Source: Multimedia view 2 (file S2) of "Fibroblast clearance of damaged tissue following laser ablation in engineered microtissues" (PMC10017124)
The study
The authors mix 3T3 mouse fibroblasts with collagen I, let them compact into a small tissue suspended between elastomer pillars, make a full-thickness hole with a diamond microdissection knife or a pulsed Nd:YAG laser (1064 nm), and compare what follows.

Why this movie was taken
It shows the fibrous matrix live around each kind of wound. Top panel: knife wound; bottom panel: laser wound. Green is reflected 488 nm light, showing matrix fibres; blue is most likely Hoechst (cell nuclei), as stated for the related still images. Frames are maximum projections of confocal z-stacks (about 30 slices, 4 µm apart). The black hole in the middle is the wound gap. The printed clock runs from 0 to 12 h over 49 frames, so about 15 min per frame (the text says 10 min). Wounds here were made larger than in the paper's other time-lapse films. Scale bars 100 µm.

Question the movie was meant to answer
How do the matrix, the cells and the gap edge change over time after wounding, and does this differ between knife and laser wounds?

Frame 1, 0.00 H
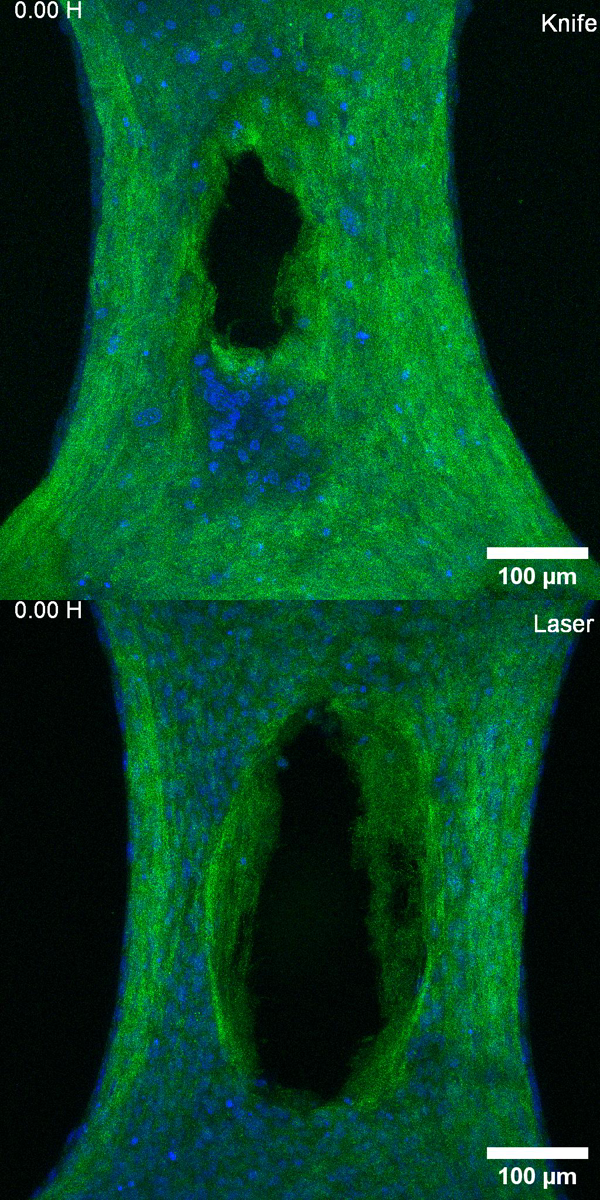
The tissue is a living, tensioned sheet: 3T3 fibroblasts grip collagen I through integrins and pull on it with actomyosin, while the elastomer pillars resist. In such tissues this contraction compacts the gel and aligns fibres between anchors; here fibres run lengthwise along both waisted flanks, with nuclei along the free edges. A full-thickness hole interrupts that load path, so stress should shift into the flanks. Closing it would require fibroblasts to move or pull the edge inward and bridge the gap, probably with new matrix. The movie asks whether the remaining matrix helps or hinders this, and whether the way of wounding matters.

Both wounds are open at the start. The knife gap, about 90 by 190 µm, has a ragged matrix edge, and small, bright nuclei crowd beside one end, possibly cells displaced or injured by the blade. The laser gap is larger, about 380 µm long, and is lined on both sides by a broad collagen shelf almost without nuclei, torn in places and bounded by dense fibre bands, with nucleated tissue beyond. The pulse probably killed or removed cells farther out than it removed collagen, though the projection could also flatten a sloping wall into this shelf. The size difference complicates comparing closure.

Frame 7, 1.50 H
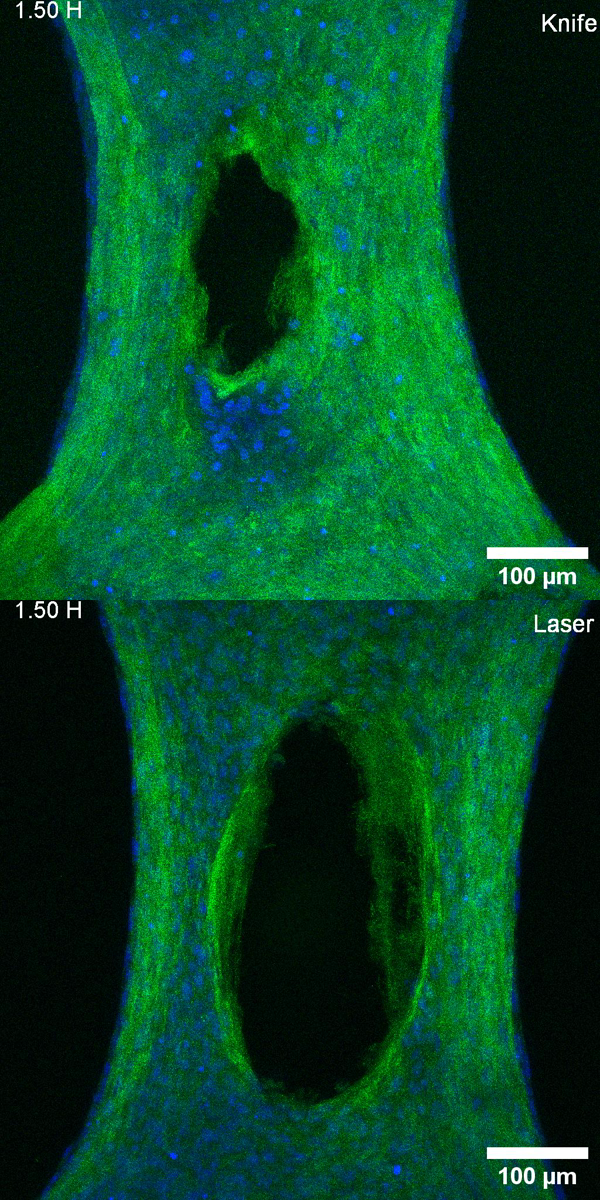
Surviving fibroblasts are probably pulling the damaged matrix back from both gaps, so each opens by about 10% in area before any closure. Elastic recoil should finish within seconds to minutes. This retraction takes more than an hour, which fits sustained actomyosin traction on a yielding, viscoelastic network. In knife-cut 3T3 tissues, early widening coincides with a fall in tissue tension [PMC4799373], so slow relaxation of the network could also contribute.

At the knife wound, the end beside the crowded nuclei retreats about 20–25 µm, roughly two thirds of it in the first 45 min, and its fibres gather into a dense, pointed fold. That densification favours compaction over digestion as the main cause. The nuclei stay clustered behind the fold and do not enter the gap.

At the laser wound, the nearly cell-free shelf draws back toward the dense bands, most clearly along its lower parts, so the open space widens and its outline smooths. The nucleated border shifts by only a few micrometres, suggesting that the cells there reel in the shelf rather than crawl over it. A sloping wall tilting upright could look similar in projection. The tissue's outer edges already draw in by about 6 µm each, so its flanks are compacting too.

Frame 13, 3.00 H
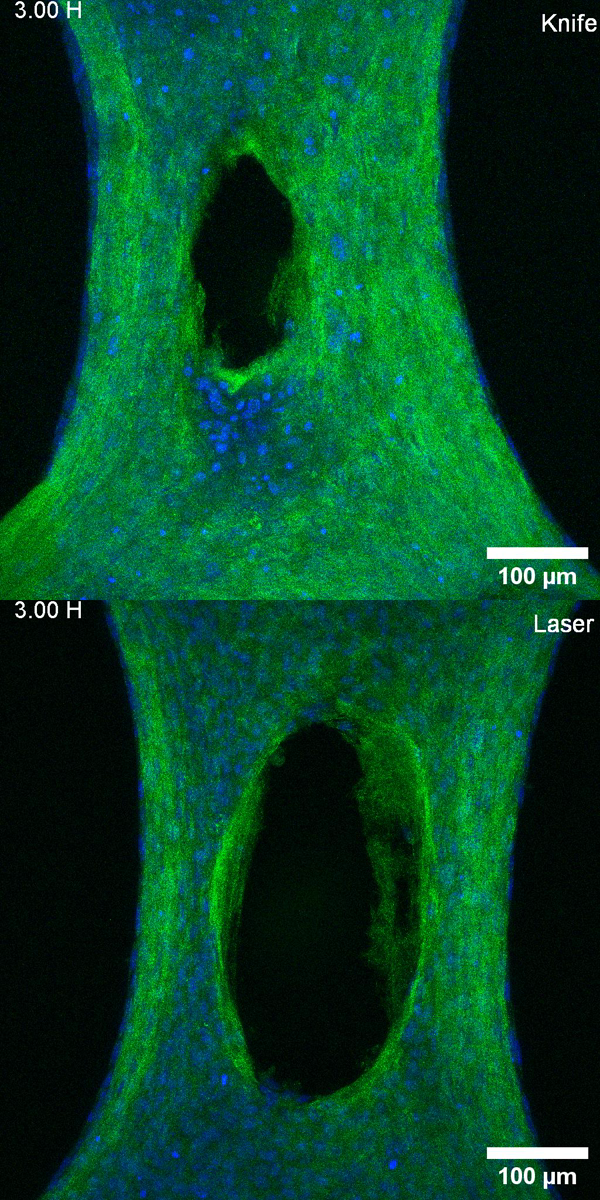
Retraction has mostly stalled, and the surviving fibroblasts now seem to be compacting and reshaping the matrix they hold; neither wound is clearly closing. At the knife wound, the gap stays nearly the same size while its ragged upper side straightens, and the dense fold stops retreating. This fits tension along the rim coming into balance with the surrounding tissue. The clustered nuclei remain behind the fold, loosening slightly at most.

At the laser wound, the shelf narrows only a little, but its upper part detaches near the gap's end and its fibres gather into a sharper band along the rim, as expected if border cells are pulling on it. Both outer flanks also draw inward by roughly 5–10 µm while the gap stays wide, so the flanks are thinning, probably because cells compact collagen carrying diverted load. One nucleus lies just inside the dense band at 2.5 h and shifts about 25 µm along and into the torn part of the shelf by 3 h. A cell therefore seems to be crawling on damaged collagen, because the shelf itself moves far less than this.

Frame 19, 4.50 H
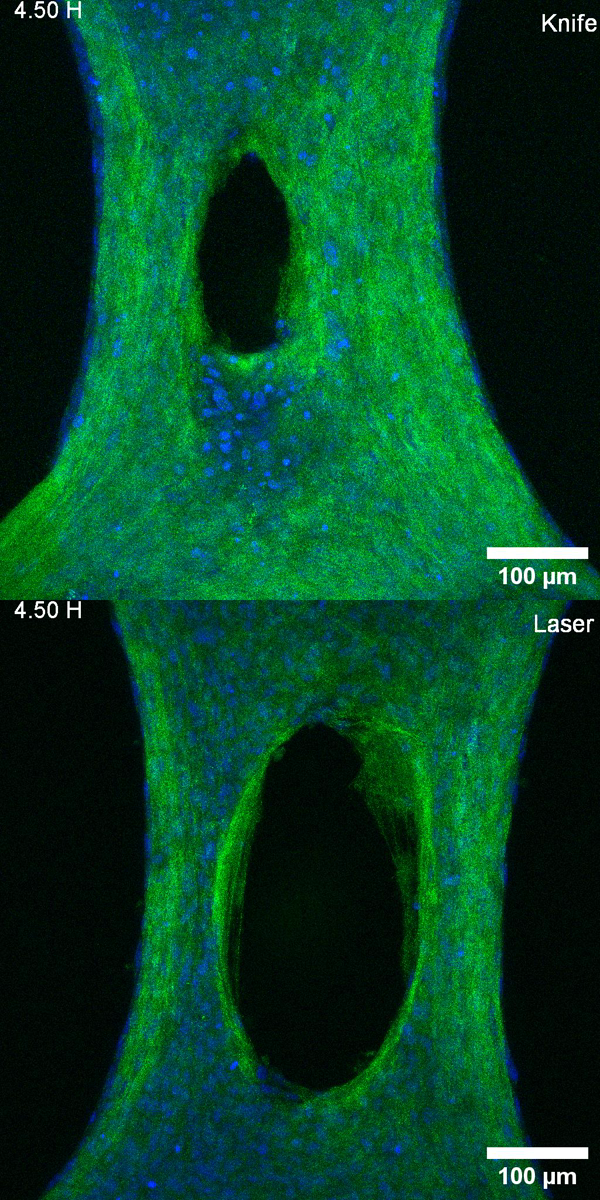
The knife wound now shows its first net inward movement, while the laser wound is still clearing damaged matrix. Fibroblasts beside the knife gap probably pull its end inward: the dense fold flattens into a smooth, concave rim and advances about 15 µm, reversing most of its earlier retreat. The clustered nuclei shift the same way by a smaller amount, so cells and matrix seem to move partly together. The sides also approach by about 8 µm, but the tissue's outer edges come in by slightly more and the flanks do not thicken, so whole-tissue contraction can explain that part. A rounded nucleus present beside the ragged edge since the start is now exposed at one corner as loose fibres are drawn into the rim, so it need not be a new arrival.

At the laser wound, most of the remaining shelf gathers against the dense rim, leaving a patch tethered by taut strands. Straightened strands favour cell-generated tension over digestion alone. The cell that entered the torn shelf moves another 30 µm into this patch, at about 20 µm per hour, and a second nucleus enters from the gap's upper end. Cells are thus starting to recolonise the shelf while it is being reeled in. The outer flanks creep inward another 5–10 µm.

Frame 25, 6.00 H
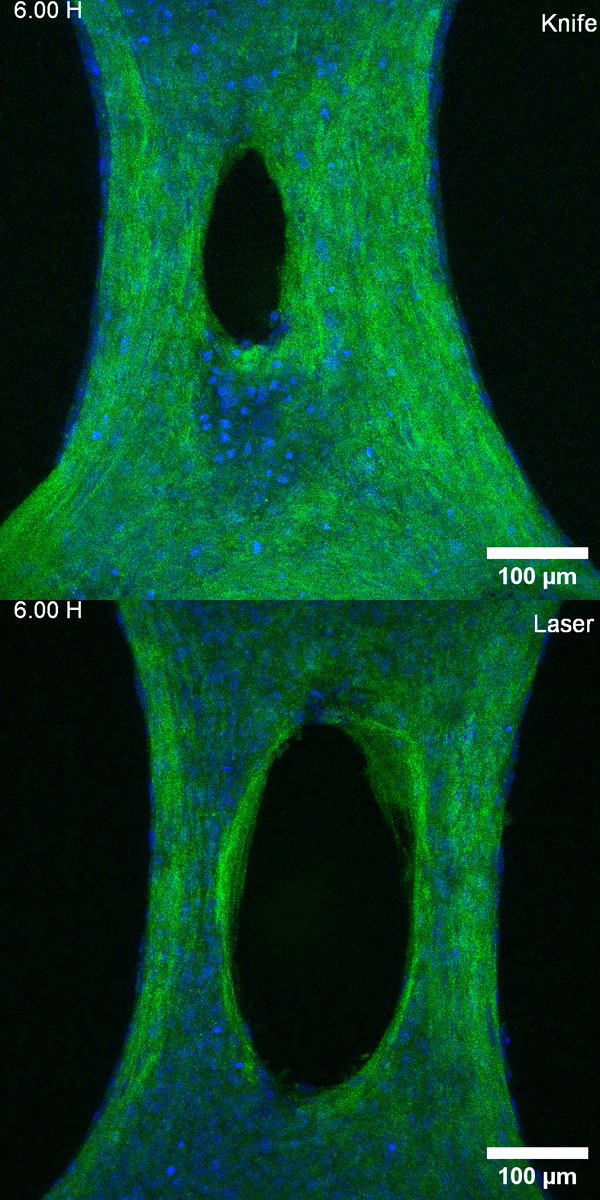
Fibroblasts throughout the knife tissue are probably contracting it, so the gap narrows by about 10 µm as part of a whole-tissue movement. The outer edges come together by the same amount and the flanks keep their thickness, so nothing need be added at the sides. In knife-cut 3T3 tissues, the first 10 h of closure were likewise attributed mainly to contraction of the hole within existing collagen [PMC4799373]. The end beside the nuclear cluster behaves differently: it advances about 12 µm, its squared corner rounds off, and a small nucleated patch with little fibre signal begins to fill that corner, hinting that cells are moving past the old matrix there. The opposite tip retreats by about 5 µm, so the gap shortens only slightly.

At the laser wound, cells are probably still reeling in the damaged shelf: its strands shorten, leaving a few fine ones, and the last patch shrinks to a wedge against the dense rim. Strand release or digestion could contribute. Nuclei remain within this wedge. The dense bands on the two sides come 5–10 µm closer together as the outer edges draw in by a similar amount, but the cleared opening stays about as large.

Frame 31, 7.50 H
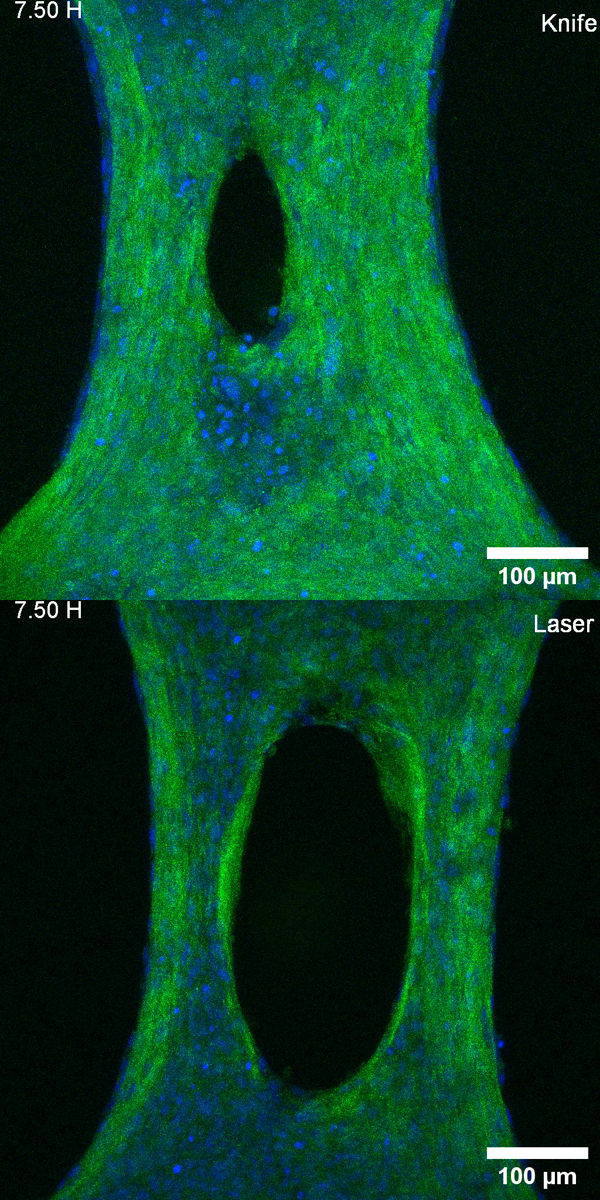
Fibroblasts at one end of the knife wound are beginning to move ahead of the old collagen. The fibre edge beside the nuclear cluster stays within about 1–2 µm of its position, while the rim of nuclei and other dim cellular signal in front of it advances about 6 µm and now stands roughly 13 µm beyond the dense fibres. Several nuclei sit in this strip, directly on the margin. Pulling the compacted fold inward therefore explains little of this step, although thin matrix could be present without giving a reflection. None of the cells spans the opening, and the sides close by only about 3–6 µm, partly matched by the outer edges moving in.

At the laser wound, border cells are probably compacting the last damaged collagen. The wedge shrinks and its frayed lower tip folds into the dense rim, while small ragged remnants at the opposite end mostly disappear. Nuclei gather in the fibre-poor zone behind the gap's upper end, some elongated along the rim, so this border is being repopulated. The opening hardly changes in size; tidying its edge has not yet become closure.

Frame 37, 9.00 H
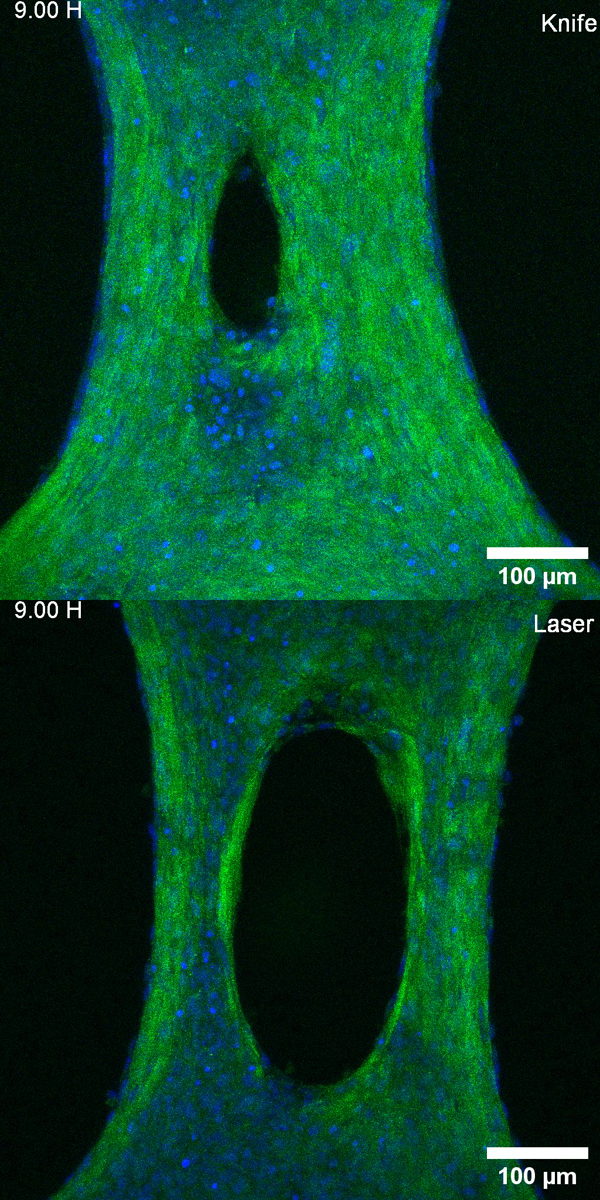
Fibroblasts at the knife wound now bridge its pointed tip and close the gap more convincingly. Within about an hour from 7.75 h, one nucleus from each side of the tip moves across the corner and the two meet, drawing the visible margin about 20 µm into the gap where little fibre signal is seen. By 9 h one of them remains out in the corner, tilted across it. Two cells arching across the shortest span, ahead of detectable collagen, is the simplest reading, though they could lie on a wall at another depth. The sides also narrow by about 10 µm while the tissue's outer edges come in by only about 4 µm, so the flanking tissue widens into the hole. This weakens whole-tissue contraction as the full explanation and favours cell addition or local pulling at the rim. At the other end, nuclei stay on the margin as it advances about 5 µm, and the old fibre edge still barely moves.

At the laser wound, border cells probably keep folding the last wedge into the dense rim. More nuclei, some stretched along the rim, show in the fibre-poor zone behind the upper end, suggesting repopulation, but the opening narrows only by about 5 µm, while its flanks still creep inward.

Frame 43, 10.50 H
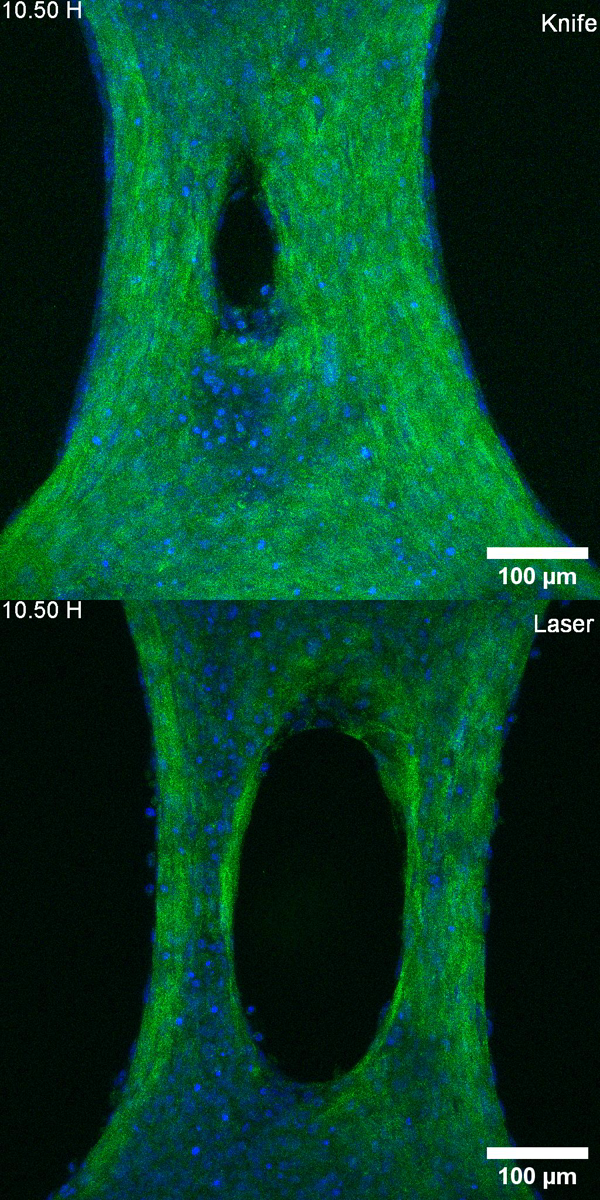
Fibroblasts at the knife wound now advance well ahead of the dense collagen, filling the gap from both ends. Beside the nuclear cluster, the margin moves inward by about 20 µm while the compacted fold behind it shifts only about 4 µm. Between them lies a widening, nucleated strip with little reflected fibre signal, so pulling the old edge inward cannot explain most of this step. In knife-cut 3T3 tissues, cells entering beyond the collagen tow and deposit fibronectin as a provisional scaffold [PMC4799373]; the same may happen here, because reflection need not show such thin matrix.

At the opposite tip, the bridging nucleus moves a further 25 µm into the gap and still lies obliquely across the corner, with a second, dimmer one behind it. Elongated nuclei now also line both sides, parallel to the rim. The sides close by about 10 µm while the outer edges stay still, so this closure is local.

At the laser wound, the opening narrows by at most about 5 µm and its dense rim persists. A few rounded nuclei now sit on its lower margin, but the cells there have not formed a comparable advancing strip.

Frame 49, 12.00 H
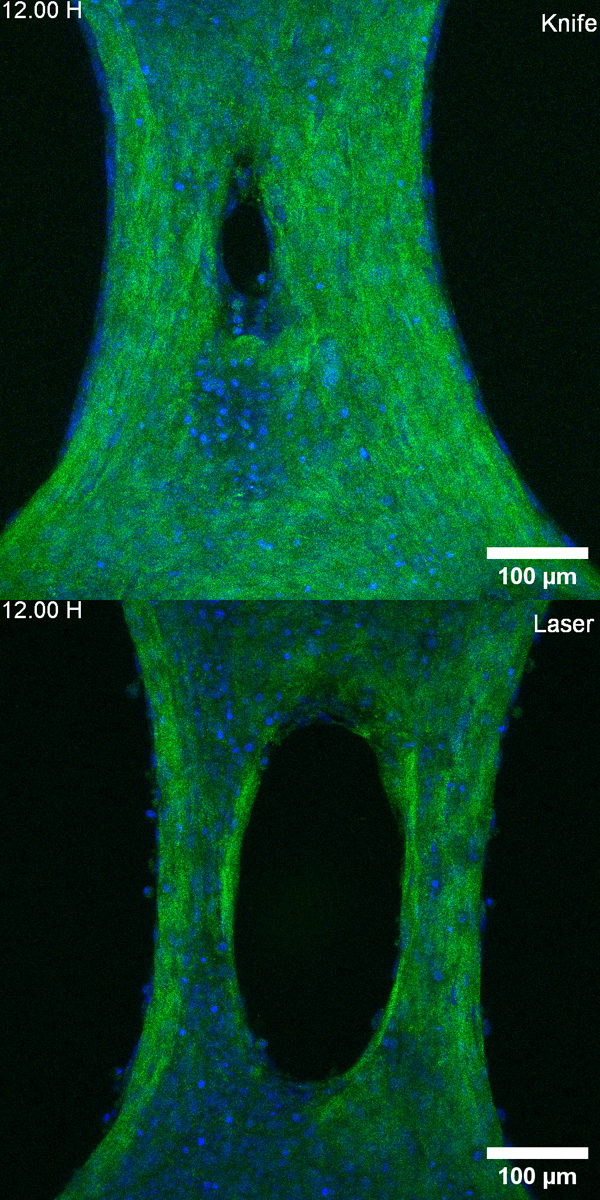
Fibroblasts at the knife wound keep closing the gap from its whole perimeter. The opening narrows from about 57 to 45 µm and its area falls by more than a third. The end beside the nuclear cluster leads, advancing about 15 µm, while the compacted fold moves only about 4 µm, so cells are still moving ahead of the old collagen. At the opposite tip the front advances only about 5–10 µm; instead, nuclei and faint fibre signal fill the dark notch behind it, from new matrix or old fibres drawn together. The nucleus that bridged this corner turns and slides onto one side, and elongated nuclei line both sides parallel to the rim. This resembles the tangential migration along the edge seen in knife-cut 3T3 tissues, where myosin staining was patchy and argued against a contractile actomyosin purse string [PMC4799373]. Neither actin nor fibronectin is labelled here.

Border cells at the laser wound largely fold the last wedge into the dense rim, but the opening stays about 165 by 365 µm. By 12 h, damaged collagen has been cleared without substantial closure. Cell loss probably delays bridging, but the larger, differently shaped gap could also explain the lag.

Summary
Fibroblasts hold this tissue under tension by pulling on collagen anchored to pillars, so each hole tests whether they can clear damaged matrix and then span open space. By 3 h the knife gap had enlarged by about 15%, its end drawing back into a dense collagen fold, probably by cell traction and relaxation of a yielding network. From 3 to 6 h the fold moved back inward and the sides narrowed, but the outer edges came in as much, so whole-tissue contraction explains the sides. The old fibre edge beside the nuclear cluster then nearly stopped, and nucleated tissue with little fibre signal advanced beyond it: hints by 6 h, clear at 7.5 h, faster after 9 h. Two cells bridged the opposite tip from about 7.75 h. By 12 h the gap was about 45 by 95 µm, against roughly 90 by 190 µm at the start.

At the laser wound, a nearly nucleus-free collagen shelf was drawn into dense rim bands, mostly by 6 h, with a last wedge largely gone by 12 h. At least one cell crawled onto this shelf from 2.5 h, so reeling-in and recolonisation overlapped. Clearance widened the opening, which then narrowed only slightly, to about 165 by 365 µm. Traction probably dominated, but digestion or a tilting wall could contribute.

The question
The movie answers partly. The two wounds clearly differ: knife damage is followed by brief retraction, contraction and cell-led partial closure (3, 6, 9 and 12 h), whereas laser damage is followed by prolonged clearance of cell-poor collagen and little closure (0, 3, 6 and 12 h). In both, the matrix edge becomes smoother, and collagen gathers before any substantial closure. Neither wound closes fully. From 4.5 h the knife gap loses about 1,300 µm² per hour; the laser opening loses about half that after 7.5 h. In knife-cut 3T3 tissues closure ran at about 1,340 µm² per hour whatever the starting size [PMC4799373], so size alone may not explain the lag. Yet in the paper's bright-field film a similarly large 1064 nm wound also cleared its lining over 3–6 h and then nearly closed by 24 h, so the stall here is not inevitable. This movie cannot establish the cause, because it shows one tissue of each kind and the gaps differ in size. Nuclei and reflected fibres also cannot show actin, cell death, digestion or thin new matrix directly.

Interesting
1. Cells outrun the old collagen at the knife wound: the fibre edge moves only about 10 µm after 6 h, while the cell margin beside the cluster advances nearly 50 µm. A fibronectin scaffold is known in similar knife wounds [PMC4799373]; whether laser rims can build one is open. I am fairly confident of the separation; depth could mislead. Test with fluorescent collagen and fibronectin plus live actin in both wounds.

2. The laser tissue's waist narrows by about 70 µm (17%), against roughly 35 µm (10%) for the knife tissue. Diverted load on thinner flanks may promote compaction, possibly opposing closure. In the bright-field film the difference over 12 h is smaller (about 15% against 12%), so the link to laser damage is weak. Test with size-matched holes, unwounded controls and pillar-force measurements.

3. Rounded nuclei protrude from the laser tissue's outer edges by 9–12 h, far from the wound; the knife tissue shows few. Some rounded edge cells also appear on knife and laser tissues in the bright-field film, so this may not be specific to laser wounds. They could be detaching, dying or dividing cells, responding to stress or imaging. The appearance is clear, the meaning speculative. Test with death and mitosis reporters, plus unwounded tissue imaged identically.

